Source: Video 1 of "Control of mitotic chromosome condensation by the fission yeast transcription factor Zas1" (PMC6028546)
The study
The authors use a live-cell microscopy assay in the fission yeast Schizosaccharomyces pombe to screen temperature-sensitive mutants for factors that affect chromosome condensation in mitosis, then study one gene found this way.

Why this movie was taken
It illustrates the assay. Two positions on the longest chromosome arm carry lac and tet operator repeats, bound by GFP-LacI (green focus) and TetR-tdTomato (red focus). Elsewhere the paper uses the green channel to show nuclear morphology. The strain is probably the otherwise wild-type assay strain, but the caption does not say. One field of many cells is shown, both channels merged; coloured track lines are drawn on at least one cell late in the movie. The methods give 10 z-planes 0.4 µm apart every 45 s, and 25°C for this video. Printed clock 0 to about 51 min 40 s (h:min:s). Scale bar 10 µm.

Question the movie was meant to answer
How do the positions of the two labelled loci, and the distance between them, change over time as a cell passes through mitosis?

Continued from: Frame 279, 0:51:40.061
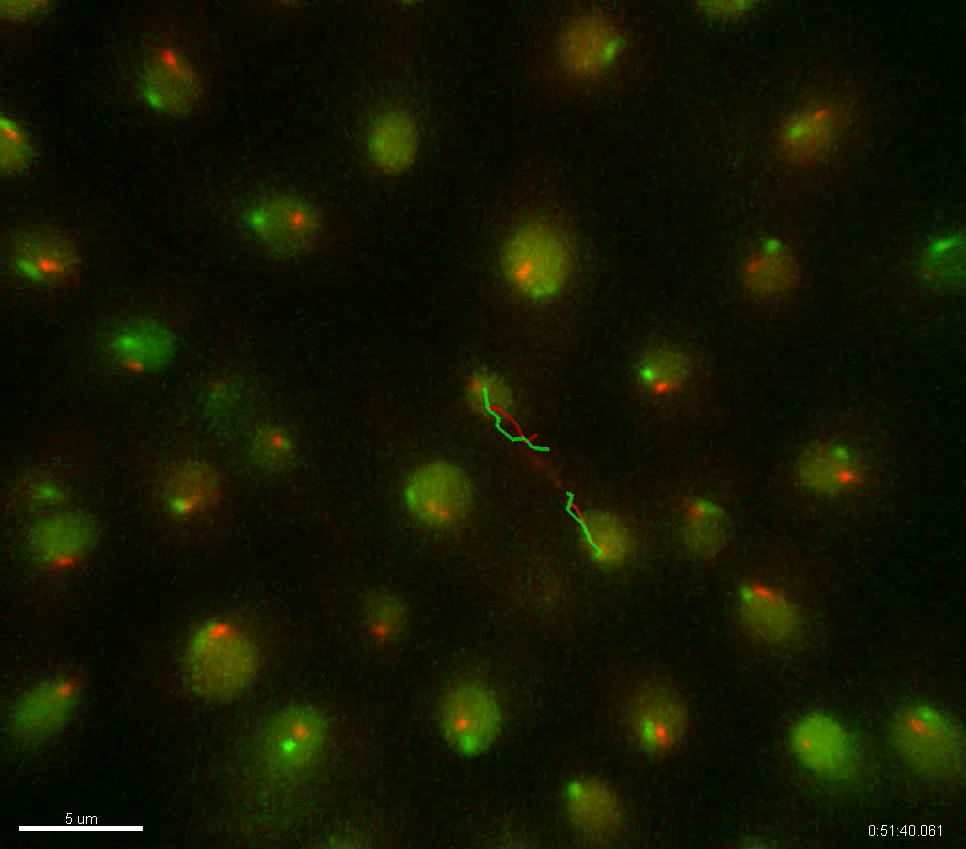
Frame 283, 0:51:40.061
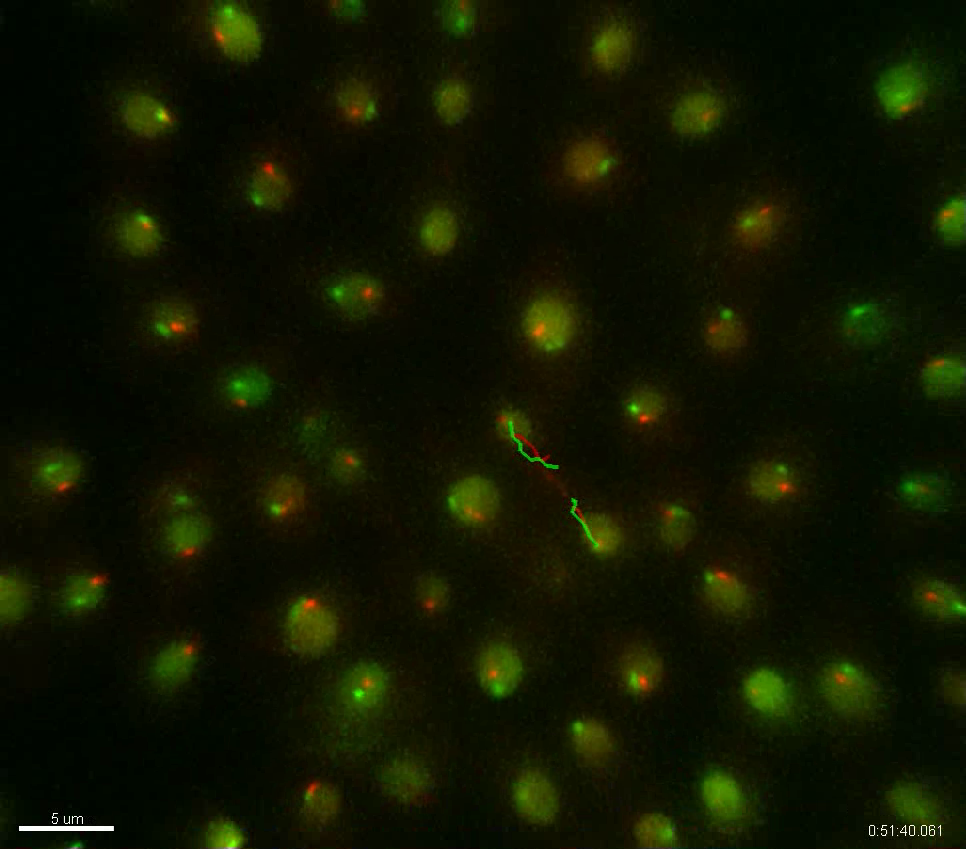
The chromosomes are still paused at 51:40.061 while the view widens, so no arm has decondensed and the tracked sister tet foci remain about 8.5 µm apart against the scale bar.

The drawn tracks keep only roughly the last seven minutes, so their inner ends are not where the sisters first parted: the lac tracks start 2 µm apart because they begin about a minute or two after lac split. From there the two lac sisters run about 3.7 and 2.6 µm outward in nearly opposite directions. Both arms are thus carried toward opposite poles, as expected if the unlabelled spindle pushes both ways; the inequality may be partly drift of the cell.

The added nuclei are round or oval, but two of them, about 7 µm apart, stand where one large bright nucleus stood at 33 min, so that cell also divided while it was out of view. Several undivided nuclei have well-spaced loci: two near the edge of the population hold lac and tet about 1.5 µm apart, and another has a short lac bar about 1.2 µm from tet. These spacings resemble the tracked cell's before mitosis and contrast with the 0.2-0.4 µm in its daughters. Other nuclei lack distinct foci, so not every cell can be scored by this assay.

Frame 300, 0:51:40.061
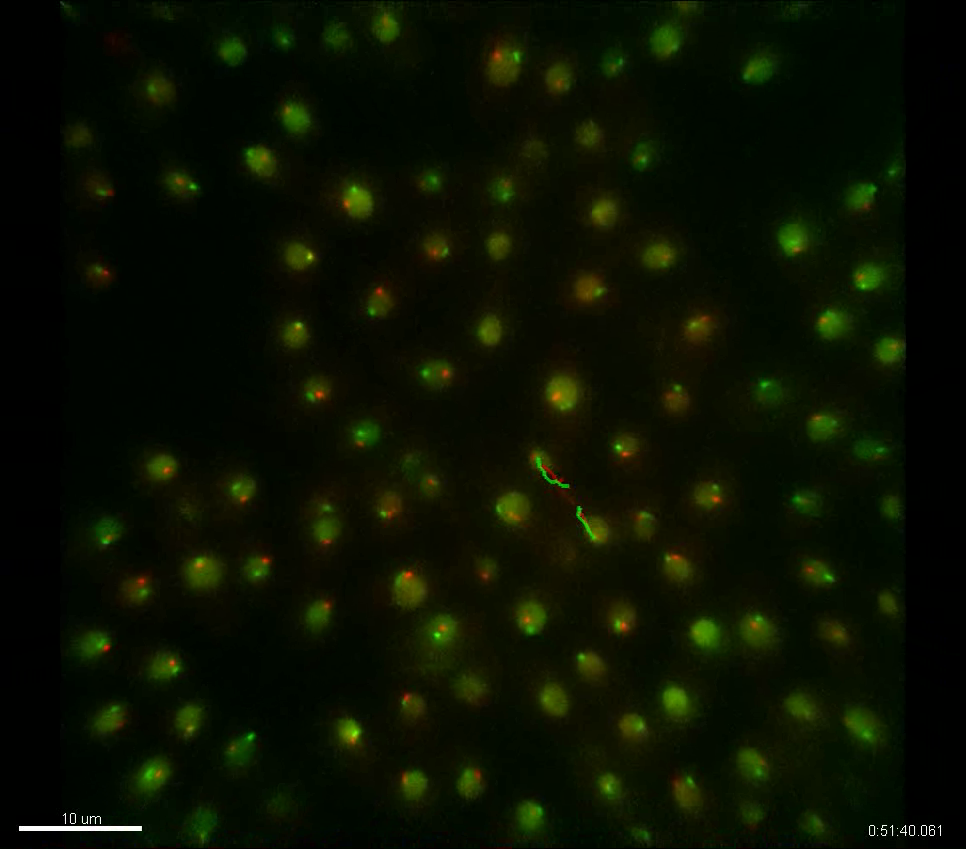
The chromosomes are still paused at 51:40.061 while the view widens to nearly the whole population. The tracked sister tet foci stay about 8.5 µm apart, so nothing has decondensed or separated further.

About 110 nuclei are now in view, against about 80 at the start and 104 at 33 min. Comparison with 33 min shows that divisions continued while the view was enlarged: at least six nuclei that were single then, including the tracked one, are now pairs 7-8 µm apart. That is about one division every three minutes, against roughly one a minute in the first 8-20 min. With a doubling time of about 3-4 h, typical near 25°C, some 80-100 unsynchronised cells should give about one every three to four minutes. The early excess therefore still fits partial synchrony, and the later pace fits a return to the background rate rather than an end to mitosis, though the counts are rough.

One newly visible nucleus is drawn to a point, with a bright lac bar at its tip and tet about 1.7 µm behind. No matching set lies nearby, so this is not clearly anaphase. A microtubule pushing on the envelope or a tethered locus could deform it, but that is a guess. Its wide spacing contrasts with the 0.2-0.4 µm in the tracked daughters, whose arms remain compact.

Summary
Each fission yeast cell carries a GFP-LacI and a TetR-tdTomato focus on one chromosome arm, so their spacing reports how the chromatin between them is folded. In round, probably interphase nuclei, flexible chromatin keeps this spacing variable, from near overlap to about 1.7 µm in projection. From about 80 nuclei, more than 20 divided by 33 min, about one a minute at first, and at least six more by 51:40. The early excess suggests partial synchrony. The diffuse reporter stayed nuclear as nuclei stretched into rods and dumbbells and split, as expected of closed mitosis.

In the tracked cell, lac and tet lay about 1.6 µm apart at 33 min, fell to 0.5-0.6 µm at 37 min, fluctuated at 0.7-1 µm until 41 min, and closed to 0.35 µm at 42:04. Sister tet foci were clearly apart at 42:51 and lac by 43:27. The nucleus was a dumbbell at 45:48 and two daughters by 47:21. Sister tet foci reached about 8.6 µm apart by 51:40, probably pushed by the unlabelled spindle. Lac and tet lay up to 0.7 µm apart in early anaphase and 0.2-0.4 µm apart in each daughter after about 48 min. Decondensation was not seen.

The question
The movie answers it largely for one cell. Before mitosis, both loci wander within a round nucleus, mostly 0.6-1.6 µm apart (32:57 to about 41 min). They come within 0.35 µm just before the sisters part; then each doubles, and the sister pairs move in opposite directions, tet leading. A second, untracked cell at the view edge repeats the order tet, lac, lac, tet at 42:04, with lac about 0.5 µm behind tet. Segregation and the compact anaphase state are clear. The onset of condensation is less so: the early shortening reverses, the closest approach is a single time point, and undivided neighbours fluctuate as much. My distances are projections, spindle and mitotic entry are unmarked, and no mutant shows that condensation factors cause the shortening.

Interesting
1. In the tracked cell lac–tet spacing goes from 0.35 µm just before sister splitting to 0.4-0.7 µm in early anaphase and back to about 0.3 µm. The trailing arm may be stretched as sisters separate and then recoil, as described in budding yeast (PMC2938479), or compact further. In the second cell's daughter, spacing rises from about 0.2 to 0.55 µm by 46.6 min. I am moderately sure of the change, not the cause. Test: 3D distances in many cells with a spindle-pole marker, with and without condensin function.

2. In one nucleus that never divides, the tet signal splits and merges repeatedly. Replicated sisters may part transiently despite cohesion, or one array may stretch. The splitting is fairly clear; its cause is uncertain. Test: compare G1 with G2 cells, and weaken cohesin.

3. In late anaphase a streak between the daughters holds TetR-tdTomato but little GFP-LacI, in the tracked cell and in an earlier GFP-rich one. A selective nuclear bridge or reporter on the spindle midzone could explain it. The streak is clear, its identity is not. Test: add envelope and tubulin markers, and image TetR-tdTomato alone.

